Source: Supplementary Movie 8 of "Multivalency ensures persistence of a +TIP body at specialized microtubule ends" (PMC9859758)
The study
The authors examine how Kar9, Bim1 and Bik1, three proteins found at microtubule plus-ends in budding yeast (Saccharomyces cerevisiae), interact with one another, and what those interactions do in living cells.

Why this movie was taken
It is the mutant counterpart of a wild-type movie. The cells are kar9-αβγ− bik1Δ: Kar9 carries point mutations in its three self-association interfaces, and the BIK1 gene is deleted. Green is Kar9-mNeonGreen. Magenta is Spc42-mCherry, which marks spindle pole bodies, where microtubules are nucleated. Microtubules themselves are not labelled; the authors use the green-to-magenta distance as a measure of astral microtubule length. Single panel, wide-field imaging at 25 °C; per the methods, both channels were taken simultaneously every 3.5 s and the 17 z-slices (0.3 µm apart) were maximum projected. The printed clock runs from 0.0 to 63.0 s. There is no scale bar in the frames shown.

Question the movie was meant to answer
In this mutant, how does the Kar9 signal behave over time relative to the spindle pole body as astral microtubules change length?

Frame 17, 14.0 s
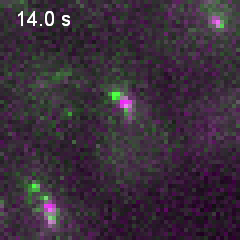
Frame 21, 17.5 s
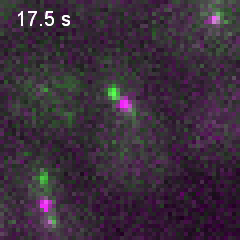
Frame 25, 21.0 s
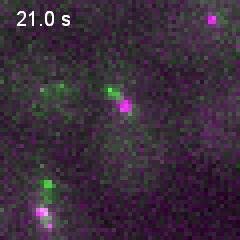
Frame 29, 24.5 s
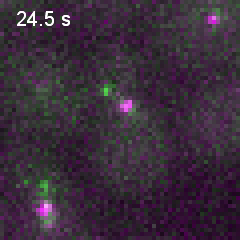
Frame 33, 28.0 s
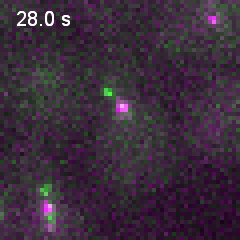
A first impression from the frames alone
Kar9 drains from the end while the microtubule appears to lengthen, before the focus is lost. Seen: the Kar9-pole gap roughly doubles between 17.5 and 35.0 s while the focus becomes smaller and dimmer, breaks into a faint trail at 38.5 s, and only near-pole Kar9 remains at 42.0 s. Kar9 at the short-spindle and isolated sites is bright later, so bleaching alone does not explain it. Inference: loss may begin during growth and precede shortening, so the defect could be slow leakage from a thinning tip assembly rather than detachment caused by shrinkage. The dim tip might even favour the switch to shrinkage. The short-spindle cell keeps a strong focus at its greatest gap, so length alone does not set Kar9 amount.

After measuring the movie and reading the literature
Kar9 spot dims unevenly before it vanishes
In one loss event in one mutant yeast cell, the Kar9 spot at a presumed microtubule tip lost about 60% of its light as it moved away from the spindle pole, in an uneven way, and the paper already says such spots vanish around the end of growth.

Kar9 marks the end of one astral microtubule in budding yeast and normally stays there through growth and shrinkage. In this mutant it does not stay reliably. The first reader suggested that Kar9 drains from the tip during growth, before shrinkage begins. The deciding test, labelled tubulin, cannot be run here, and there is only one loss event, in one cell.

The core of the observation is real. Between 17.5 and 35.0 s the outer focus goes from 0.69 to 1.14 um from the pole and its signal from 1552 to 571 units, against background noise of 61 to 68. The fall holds at every aperture size tried. Bleaching is about 0.1 %/s and the pole marker stays equally bright.

The fall is uneven: half gone by 24.5 s, partly back at 31.5 s, halved again at 35 s and gone at 38.5 s. The rebound is large against background but only about twice the frame-to-frame scatter seen earlier, so a noisy steady fall is not excluded; a straight-line decline has p=0.07. At 21 s the focus is two lobes. I first read the later rise of pole-side green as Kar9 moving from the tip. Frame-to-frame changes do not support that (rho -0.08, p=0.81), so I withdraw it.

Comparison weakens any general rule. In the two tracked mutant cells, 0 of 4 growth phases has a significant linear decline; in wild type 1 of 2 does, and that cell keeps its focus.

The paper covers the main point. It says puncta generally disappear at what seems to be the end of growth or shortly after shrinkage starts. Fig. 5c shows this very event and marks loss at the dim 35 s focus; several Fig. 5d loss traces end while length rises. Its pooled analysis finds almost no intensity change in growth for this mutant and a fall in shrinkage (Fig. 5f), which speaks against leakage during growth as the usual route. Total Kar9 on astral microtubules is also lowest in this mutant.

I favour a weak, fluctuating focus lost near the end of growth, at about 50%. Cause, order relative to catastrophe, and any effect of a dim tip on shrinkage are untested. What is left as new is the uneven dimming of one trace before loss, which the paper neither describes nor aligns to the loss. It is scored low.

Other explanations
1. First reader's slow leakage during growth (about 25%). For: net 63% loss beyond bleaching; the uncertain rebound does not exclude a noisy steady fall. Against: linear trend p=0.07; the other mutant growth phases show no significant fall; the paper's pooled growth-phase change in this mutant is near zero and less negative than wild type (Fig. 5f).

2. Detachment at or just after catastrophe, around 35-38.5 s, with earlier dimming incidental (about 20%). For: largest proportional drops are the last two; authors mark the 35 s focus as the loss; the paper finds intensity falling in shrinkage. Against: the tip was already halved at 24.5 s.

3. Movement blur or z effects alone (about 5%). Max projection spans 17 slices at 0.3 um and the pole stays bright, but the tip itself was not z-resolved; the first reader's z refutation test cannot be run on a projection.

4. Bleaching: rejected as sole cause (about 2% over the window).

5. Tilt into the image plane could widen the 2D gap without growth. Not testable; it affects the 'during growth' wording of every reading above.

That a dim tip favours the switch to shrinkage: untested.

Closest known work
Nearest: PMC9859758 (source, opened): same cell and event; reports loss around the end of growth and plots growth-phase intensity change. Left as new: only the uneven pre-loss dimming in this one trace, which it does not describe or align to loss.
PMC7895971 (opened, passages): Kar9 on the two poles fluctuates in symmetric cells, wild type and kar9-AA; different genotype, and no tip loss against microtubule length in the passages read.
PMC7018511 (opened, passages): in vitro EB3 and GTP-cap length set microtubule stability; background for the idea that less tip protein means more catastrophe, not Kar9.
PMC6754230 (opened, but the word search for Kar9 returned no match): by abstract, spindle poles control plus-end dynamics and cargoes.
PMC9859754 (abstract only): reconstituted multivalent +TIP comets in fission-yeast proteins.
PMC10130750 (abstract only): Bik1 stabilises Kip2 at ends; possible bik1-deletion contribution, untested.

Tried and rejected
Tip-to-pole transfer of Kar9: claimed in my first draft, withdrawn after the frame-to-frame test. Bleaching. Pole defocus. A general link of growth with Kar9 loss: 0 of 4 mutant growth phases significant, 1 of 2 wild-type phases significant. Spearman of tip amplitude with gap (-0.83 over 0-35 s): not used as proof, because both trend with time. The wild-type tip picker jumped to the inner focus at 28 s; that point was left out of phase slopes. A first capsule script failed, corrected in a check. Phase boundaries in a check were chosen by eye, so their p values are descriptive.

